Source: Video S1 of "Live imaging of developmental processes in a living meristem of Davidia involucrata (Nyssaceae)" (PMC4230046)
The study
The authors build an automated epi-illumination light microscope to film a single living meristem of the handkerchief tree over many days, instead of reconstructing development from many fixed samples. The meristem is a male floral unit (condensed inflorescence) at the tip of a short branch cut from a garden tree, dissected and kept with its cut end in tap water in a moisture chamber.

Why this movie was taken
It is the first of two consecutive time lapses of the same untreated meristem. Colours are natural, under weak indirect LED light; there is no fluorescent marker. Each frame combines a stack of about 70 focus positions, taken once per hour with a 10-fold objective; focus range was readjusted by hand twice a week. One panel, with printed date and a 24-hour bar filled red to the current hour: 1 July 2011, hour 17, to 13 July 2011, hour 23. Scale bar 500 µm.

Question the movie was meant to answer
When and where on the meristem do flower primordia appear, and how do basal ones compare with the others in time of initiation and growth?

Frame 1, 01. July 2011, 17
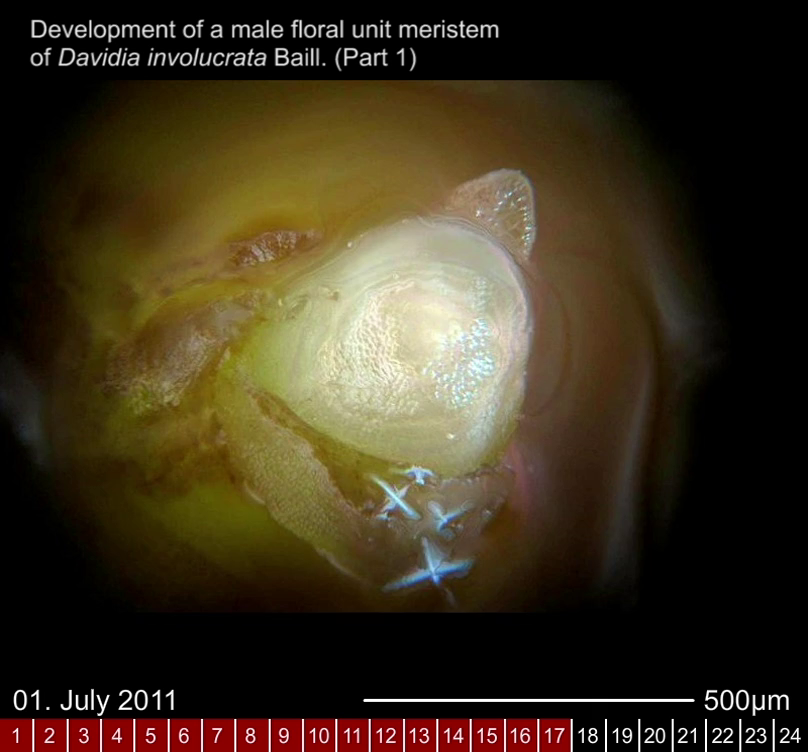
The dome at the centre is the male floral unit meristem of Davidia, a growing tip roughly 350 to 400 µm across that should turn into a head of many reduced male flowers. In flowering-plant meristems generally, small, thin-walled cells divide in the surface layers and the core beneath. Auxin, carried through the epidermis, collects at certain sites, where faster growth and loosening walls push out a primordium. Each new primordium drains auxin from its surroundings, which helps space the next. Hourly imaging of one living tip will test whether flowers start in a sequence or nearly together, and whether those at the base keep pace with the rest.

At the start the meristem has made no flower I can recognise: the dome is smooth and rounded, without bulges or furrows, and its fine surface grain probably reflects small epidermal cells. Its pale, glossy flank grades to yellow-green toward one side of the base, suggesting chlorophyll-bearing tissue there. The brown, ragged tissue around it is probably the stumps of bracts or bud scales removed in dissection, with wounded cells oxidising their phenolics; a pointed flap remains beside the dome. The dome itself is not browned or collapsed, so it appears turgid and intact, though one frame cannot show that it is growing.

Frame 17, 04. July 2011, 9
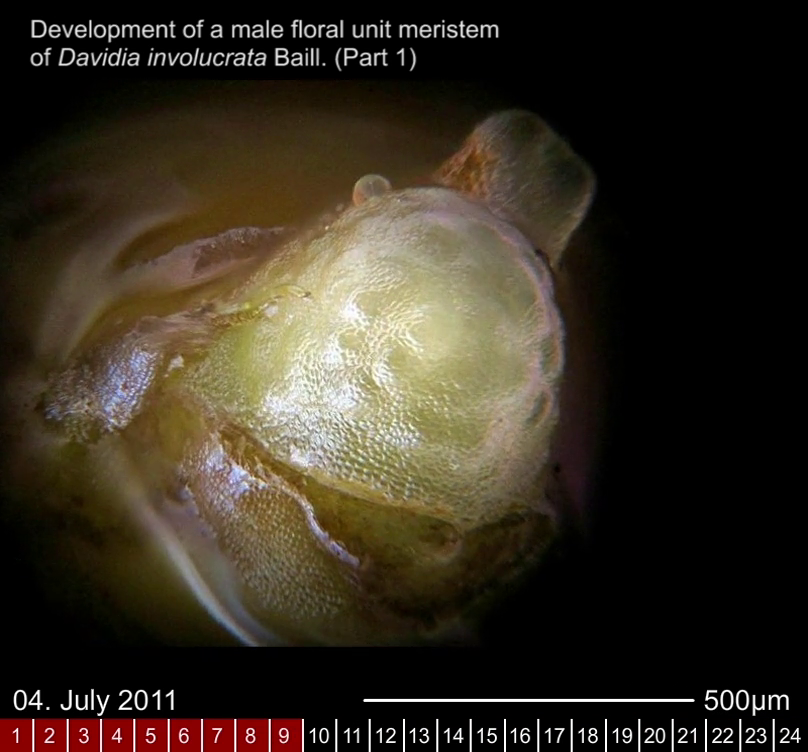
The meristem has enlarged and is already patterning its first flowers: it now spans roughly 450 to 500 µm, and a row of low bulges scallops its flank on the side away from the greener base. The cut bract below it has not lengthened since 1 July, so most of this is probably real growth, although tilt may add to it. By the evening of 3 July, after two unrecorded days, the scallops are present and shallow mounds already undulate across the middle of the exposed face. Both become somewhat clearer overnight, while the lowest part of that face stays nearly smooth. They are probably the first flower primordia, where auxin maxima would be driving local growth. The upper and middle dome thus seems to pattern before the base, as reported for Davidia heads, where new flower meristems arise toward the base (PMC7204434).

The surface grain now resolves into small, rounded cells, supporting the epidermal reading. The flap beside the dome has become larger, blunter and more translucent, so its cells are probably still expanding despite the dissection. Next to it, a small conical nub of about 40 µm swells overnight into a clear sphere of about 55 to 60 µm; it could be a swelling gland or hair cell, or an exuded droplet.

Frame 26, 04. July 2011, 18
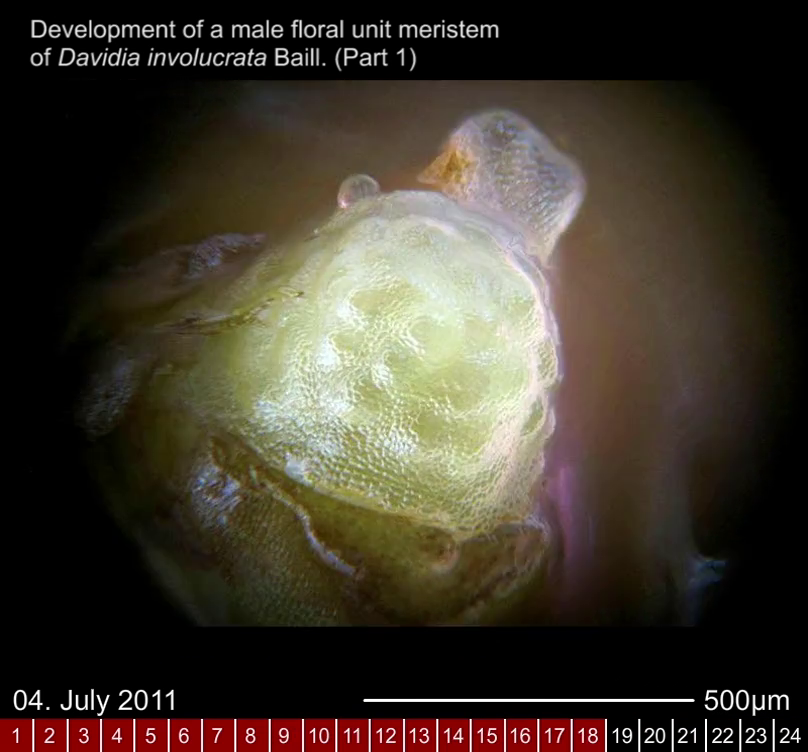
The meristem is now extending its flower pattern down the exposed face. The mounds already faintly visible in the middle this morning form a field of low, rounded bumps separated by shallow furrows, roughly 80 to 100 µm apart and continuous with the scalloped flank. They look clearer as soon as the lighting changes at hour 10, and again at hour 18, so those steps are not sudden outgrowth. A slower change is real: through the afternoon a lower set of mounds emerges in tissue that was nearly smooth last evening. These are probably flower primordia, each rising where local auxin speeds growth while the cells between expand less.

The dome's surface enlarges by only a few per cent, so existing tissue is being subdivided. The upper and middle mounds look similar in height and appear nearly together, with the lower ones following. That fits the fractionation described for Davidia heads, almost simultaneous but adding flower meristems toward the base (PMC7204434). The lowest flank toward the greener base still has a smooth sheet of small cells; it may start later, or form no flowers. The sphere gains perhaps a tenth in width, and the flap shows no clear growth.

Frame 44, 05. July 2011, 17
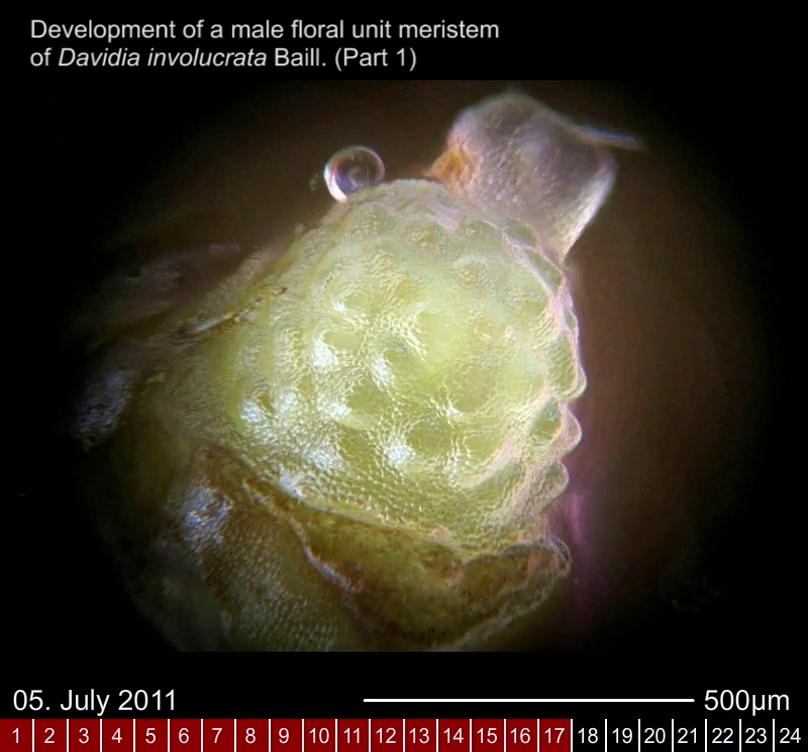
The floral primordia are now growing outward as separate buds, and initiation is spreading toward the base. Mounds already present yesterday stand higher between deeper furrows, and along the profile low scallops have become rounded domes projecting roughly 20 to 30 µm. The change is gradual through the night and day. Probably cells on each bud keep expanding and dividing while boundary cells between them grow slowly, as in other flowering-plant meristems.

Below the older scallops on that flank, nearly smooth tissue gains another bulge overnight, which sharpens during the day but stays smaller. On the facing side the lowest mounds, faint yesterday, also gain a furrow above them and read as buds. Both favour later basal initiation over a region that forms no flowers. Beneath them a narrower smooth strip remains, so its fate is open. The whole dome has enlarged by perhaps 5 to 10%, so growth now accompanies subdivision.

The sphere beside it widens from about 60 to 90 µm; its smooth, glassy clarity favours an exuded droplet over a cell, though neither is proven.

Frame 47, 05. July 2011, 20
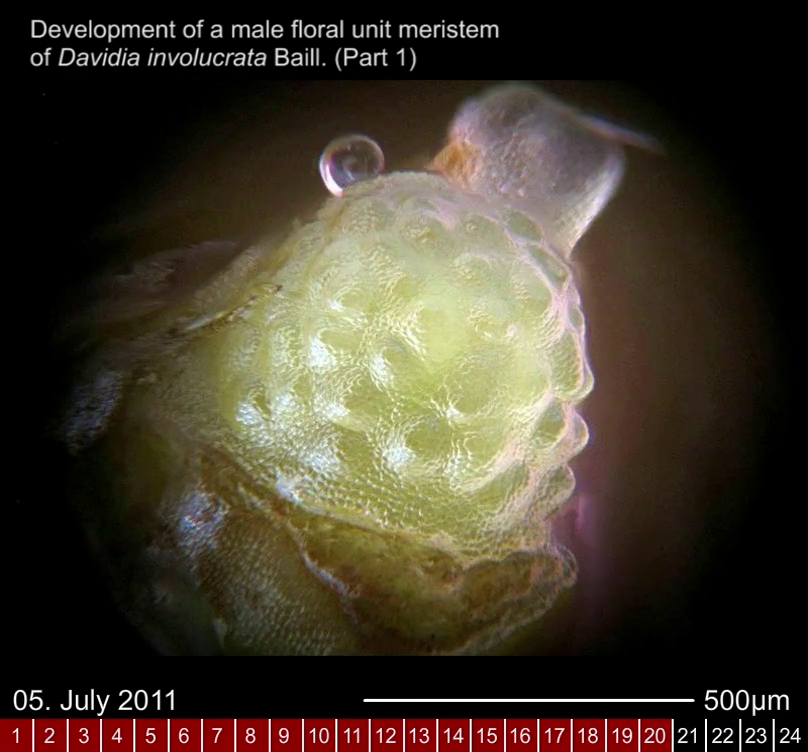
The floral unit shows no resolvable growth over these three hours: the primordia keep the same number, spacing and relief, and the furrows between them are no deeper. The dome looks 2 to 3% larger, but the dead stumps spread by about the same amount, so this is probably a change of image scale with refocusing rather than growth. The same effect may have inflated the 5 to 10% enlargement I reported earlier.

The stillness fits the slow pace of bud outgrowth seen so far. Division cycles in other plant meristems usually last from about half a day to several days, so most cells here probably completed only a fraction of one, with wall expansion too small to see. The youngest basal bulge on the profile still lags behind the buds above it, and the facing basal strip remains smooth, so late basal initiation stays likely but gains no new support.

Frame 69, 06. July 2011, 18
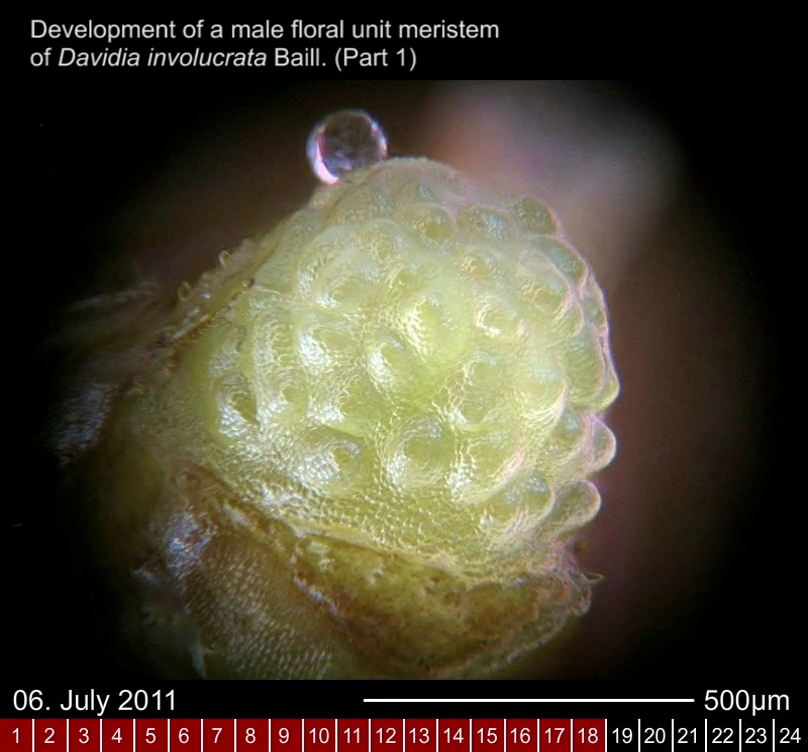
The floral primordia are growing from mounds into distinct domed buds, and the late basal bud is catching up. On the profile, the lowest bud lagged yesterday as a small bulge; it broadens overnight and now projects about as far as the bud above. On the facing side, buds of the lowest row gain clearer rims. The dome's surface widens by about 9% in 22 hours, while the cut stump beneath it is displaced outward but hardly enlarges, so this is growth rather than a change of scale. Probably bud cells keep expanding and dividing while boundary cells stay restrained, so later initiation need not leave basal flowers smaller.

No new row appears: the basal strip remains a smooth sheet of small cells, perhaps not yet competent or sterile.

The sphere widens by about a quarter, to roughly 120 µm, and small clear beads appear along the cut edge of the upper flank, which supports exudation, though swollen wound cells or hairs remain possible. On the rim of the lower stump a narrow outgrowth reaches about 30 µm by evening, probably a young hair. The flap's blur probably reflects refocusing, not decay.

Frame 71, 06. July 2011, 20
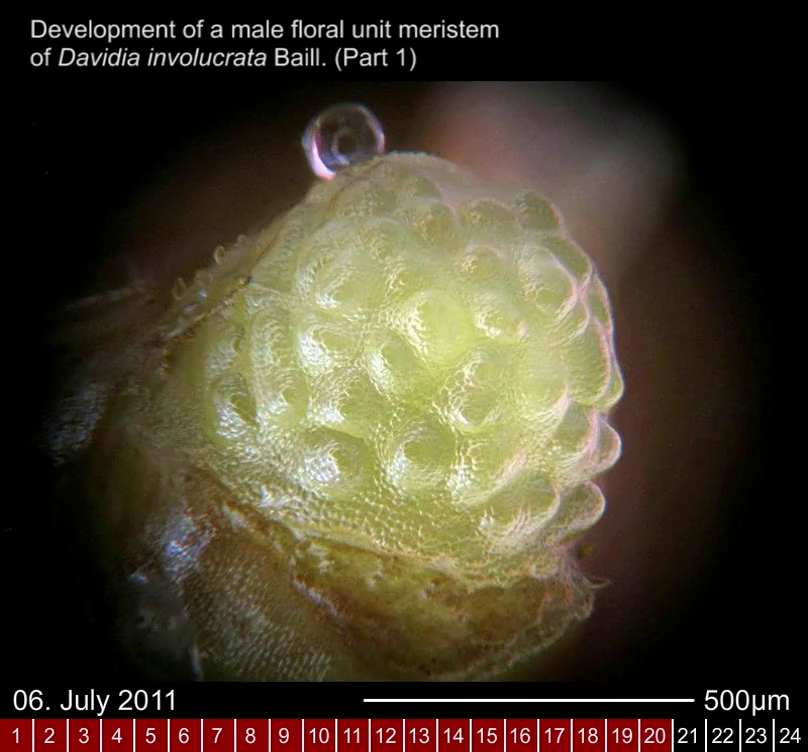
The floral unit does not measurably develop over these two hours. Each bud keeps its neighbours and relief, the two lowest profile buds still project about equally, and no new bump appears in the basal strip or in the furrows. The dome widens by only about 1%, and the dead stumps shift outward with it, so that is a scale change rather than growth. The buds look sharper and the one facing us brighter only because the glare on their crests has gone, so I would not read this as bulging or greening.

The buds' steady gain in relief over the past day must therefore come from growth too slow to resolve in two hours. It probably reflects gradual wall yielding and cell division, not a rapid turgor-driven swelling. The sphere and the small beads on the cut edge persist without clear enlargement, which does not settle whether they are droplets or swollen cells.

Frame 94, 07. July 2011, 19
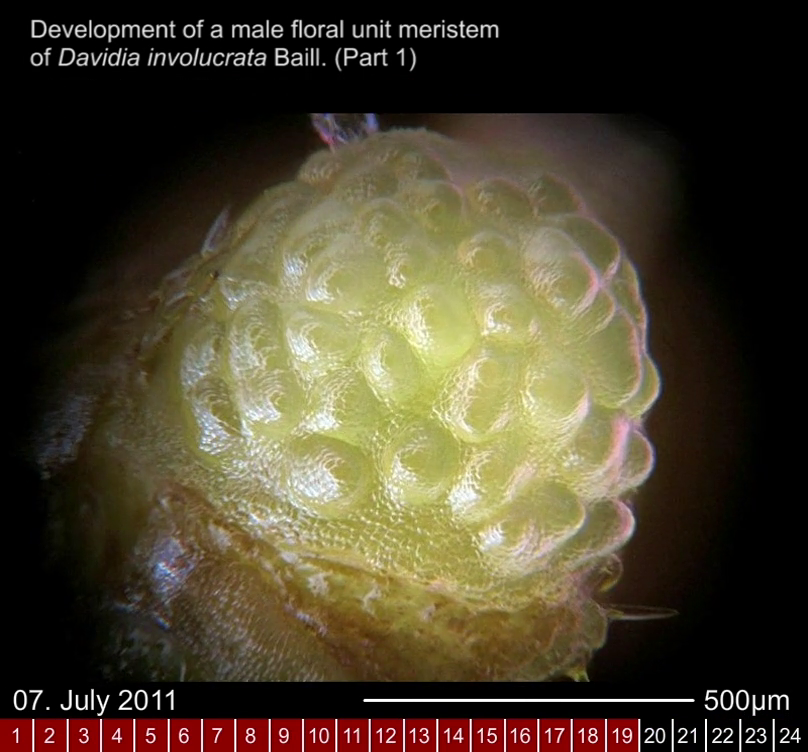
The floral unit is still enlarging its existing buds rather than starting another row. Over 23 hours the buds swell and round up, and furrows deepen, most clearly on the flank nearest the upper cut edge, where ridges now read as separate buds. The exposed face widens by about 10%, while the cut stump is pushed outward but hardly enlarges, so nearly all of this is real growth. The two lowest profile buds still keep pace with those above, and the facing basal strip stays smooth.

A hair on the lower stump's rim lengthens steadily from roughly 35 to 105 µm, about 3 µm per hour, tapering to a point, probably by polarised wall expansion of a single cell. A similar spike replaces beads on the upper cut edge, so I now think at least some beads were young hairs rather than exudate.

The sphere crumples between about hours 11 and 15 while staying nearly as broad, although its top is out of view. That wrinkled skin favours a swollen cell losing turgor over the free droplet I preferred, although a skinned-over exudate remains possible. Below the lowest profile bud, a second clear, rounded body about 40 to 55 µm across emerges from about hour 13 where only a dark smudge showed before. It may be another swollen cell, but a change of focus could have revealed it.

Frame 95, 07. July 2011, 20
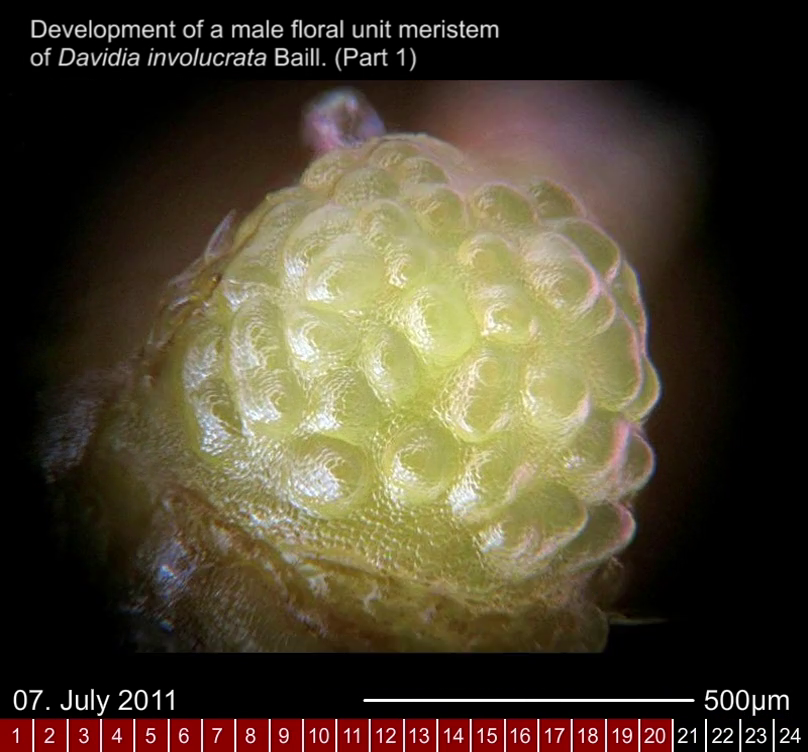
The floral unit shows no resolvable growth in this hour. Buds on the facing side and along the profile keep their outlines, neighbours and furrows, and the basal strip stays smooth. This again fits slow wall expansion and division within buds that are already established.

A shift of focus and framing gives a clearer view of the far upper flank, where distinct, rounded buds, roughly 65 to 90 µm across, are covered by fine cells. They did not arise now, since the same cluster could already be made out there two days ago. Primordia therefore cover nearly all the visible dome, supporting broad subdivision of its surface. These buds look smaller than many facing us, but foreshortening prevents me from calling them younger.

The glassy body above them, the crumpled sphere, is now fully in view, about as broad as before but wrinkled, so its larger appearance is not reinflation. The lower hair's fading likewise reflects focus, not shrinkage.

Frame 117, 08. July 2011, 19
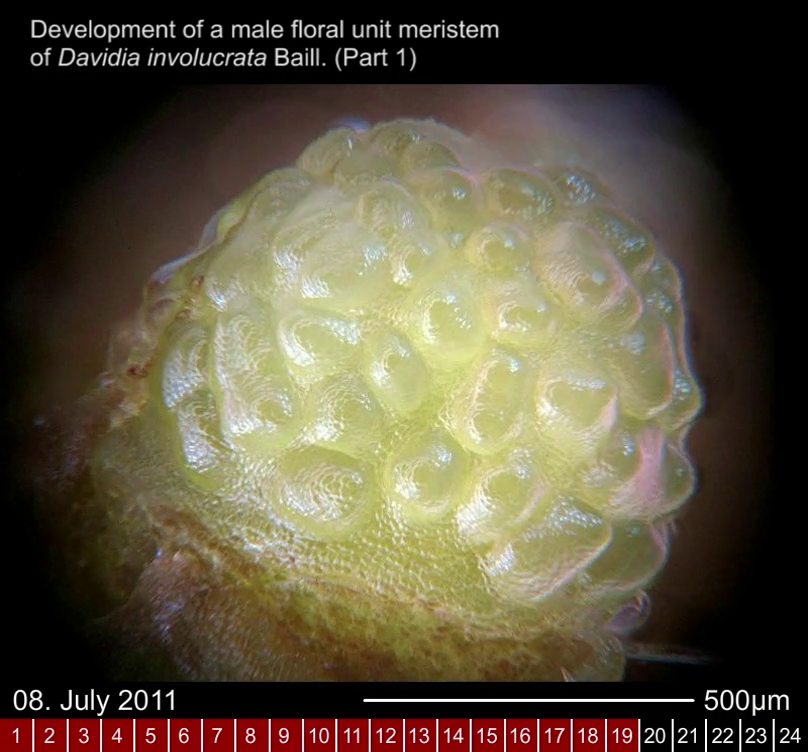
The floral unit keeps enlarging its established buds, and the basal ones now look at least as vigorous as the rest. Over 23 hours the exposed face widens by about 10%, without a distinct day or night burst. The cut stump moves outward without measurably enlarging, so this is real growth, at the same pace as the previous day.

Tracked cell patterns spread by about 8 to 10% on both middle and lowest facing buds. The large low bud near the profile spreads slightly more, about 12% overall and 15% along its long side, and its free side becomes more angular. Its cells are probably expanding and dividing a little faster, with crowding against neighbours shaping it, although a slight tilt could contribute. The facing basal strip still forms no row, and no bud yet shows stamens. New glints on the crests come from changed lighting, not from organs.

The crumpled sphere shrinks from about 85 µm tall to a low stub between hours 2 and 5, while the buds beside it stay put. It has therefore shrivelled rather than been hidden by growth, which favours the loss of turgor or drying suspected yesterday. The second rounded body, below the lowest profile bud, now looks curled and wrinkled, perhaps having lost turgor too, though focus also changes there.

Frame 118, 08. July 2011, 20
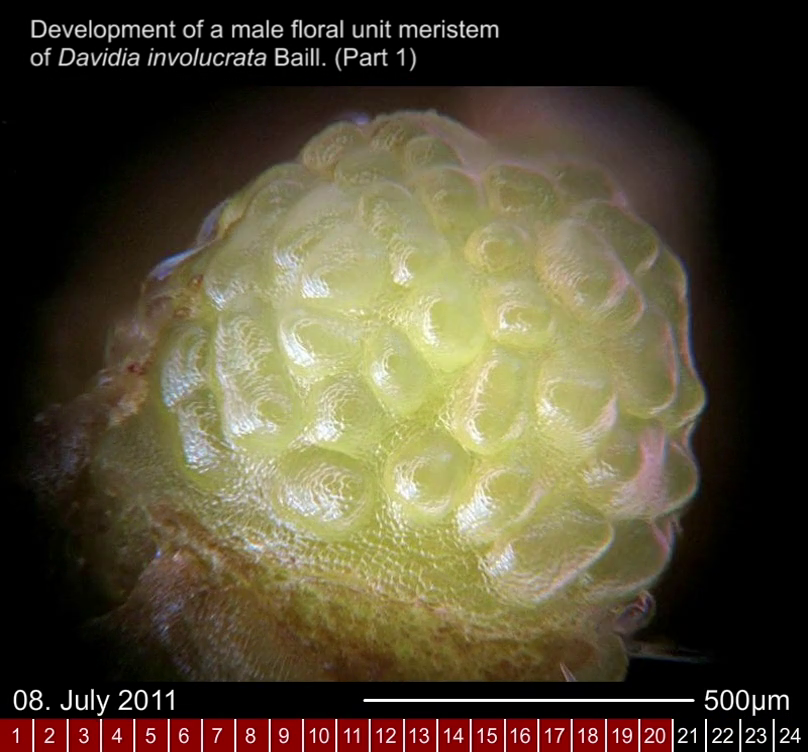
The floral unit shows no resolvable development in this hour: the facing buds keep their size, neighbours and furrows, the large angular basal bud is unchanged, and the basal strip remains a smooth sheet of small cells. Buds along the profile seem to move outward by about 5 µm, but those in the middle stay in place. A change in how the deeper focus planes were combined explains this better than a sudden burst of growth at the rim, which would also be faster than the steady growth seen so far.

Buds toward the top and far side look flatter only because the glare on their crests has gone; their outlines persist, so they have not lost turgor. Underneath, slow wall expansion and cell division probably continue. The small curled body below the lowest profile bud also persists, and its identity remains open.

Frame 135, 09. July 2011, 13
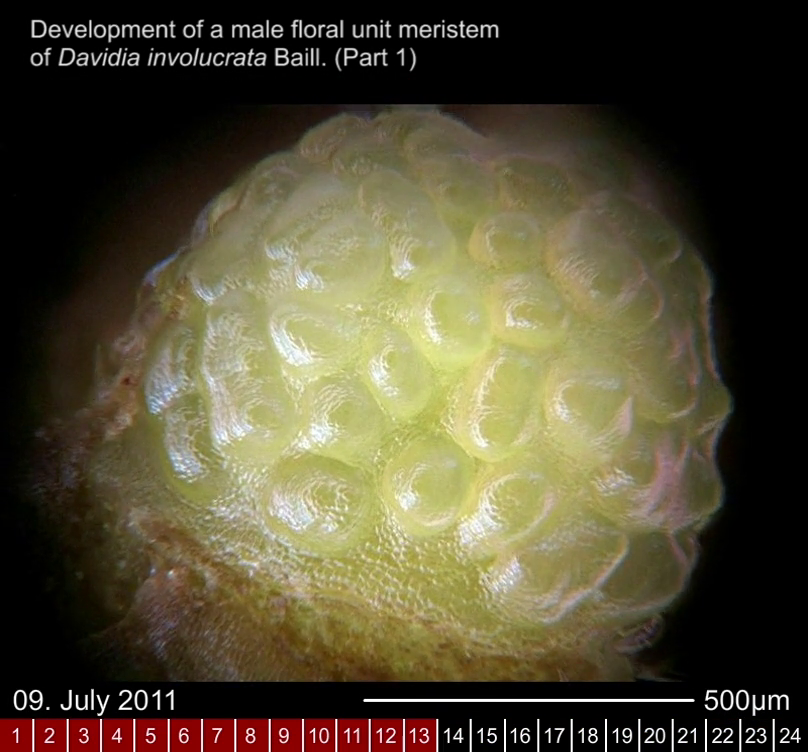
The floral unit is still enlarging and rounding the buds it already has, at about the pace of the previous day. The exposed face widens by roughly 7% in 17 hours, gradually through the night and morning, which suggests sustained wall expansion and division rather than a burst tied to day or night. The cut tissue is pushed outward without enlarging, so this is real growth.

The surfaces of the two lowest buds facing us spread by 6 to 7%, about as much as buds in the middle, and they become rounder, with clearer rims. Their flanks are probably growing while boundary cells stay restrained. The large angular basal bud spreads by about 9%, again somewhat more than these neighbours, so late-starting basal buds keep pace or better; tilt could exaggerate this.

No new row appears in the smooth basal strip, and no bud shows stamens. The far upper buds fade through loss of focus, not regression. The curled body persists, carried down beside the lowest profile bud.

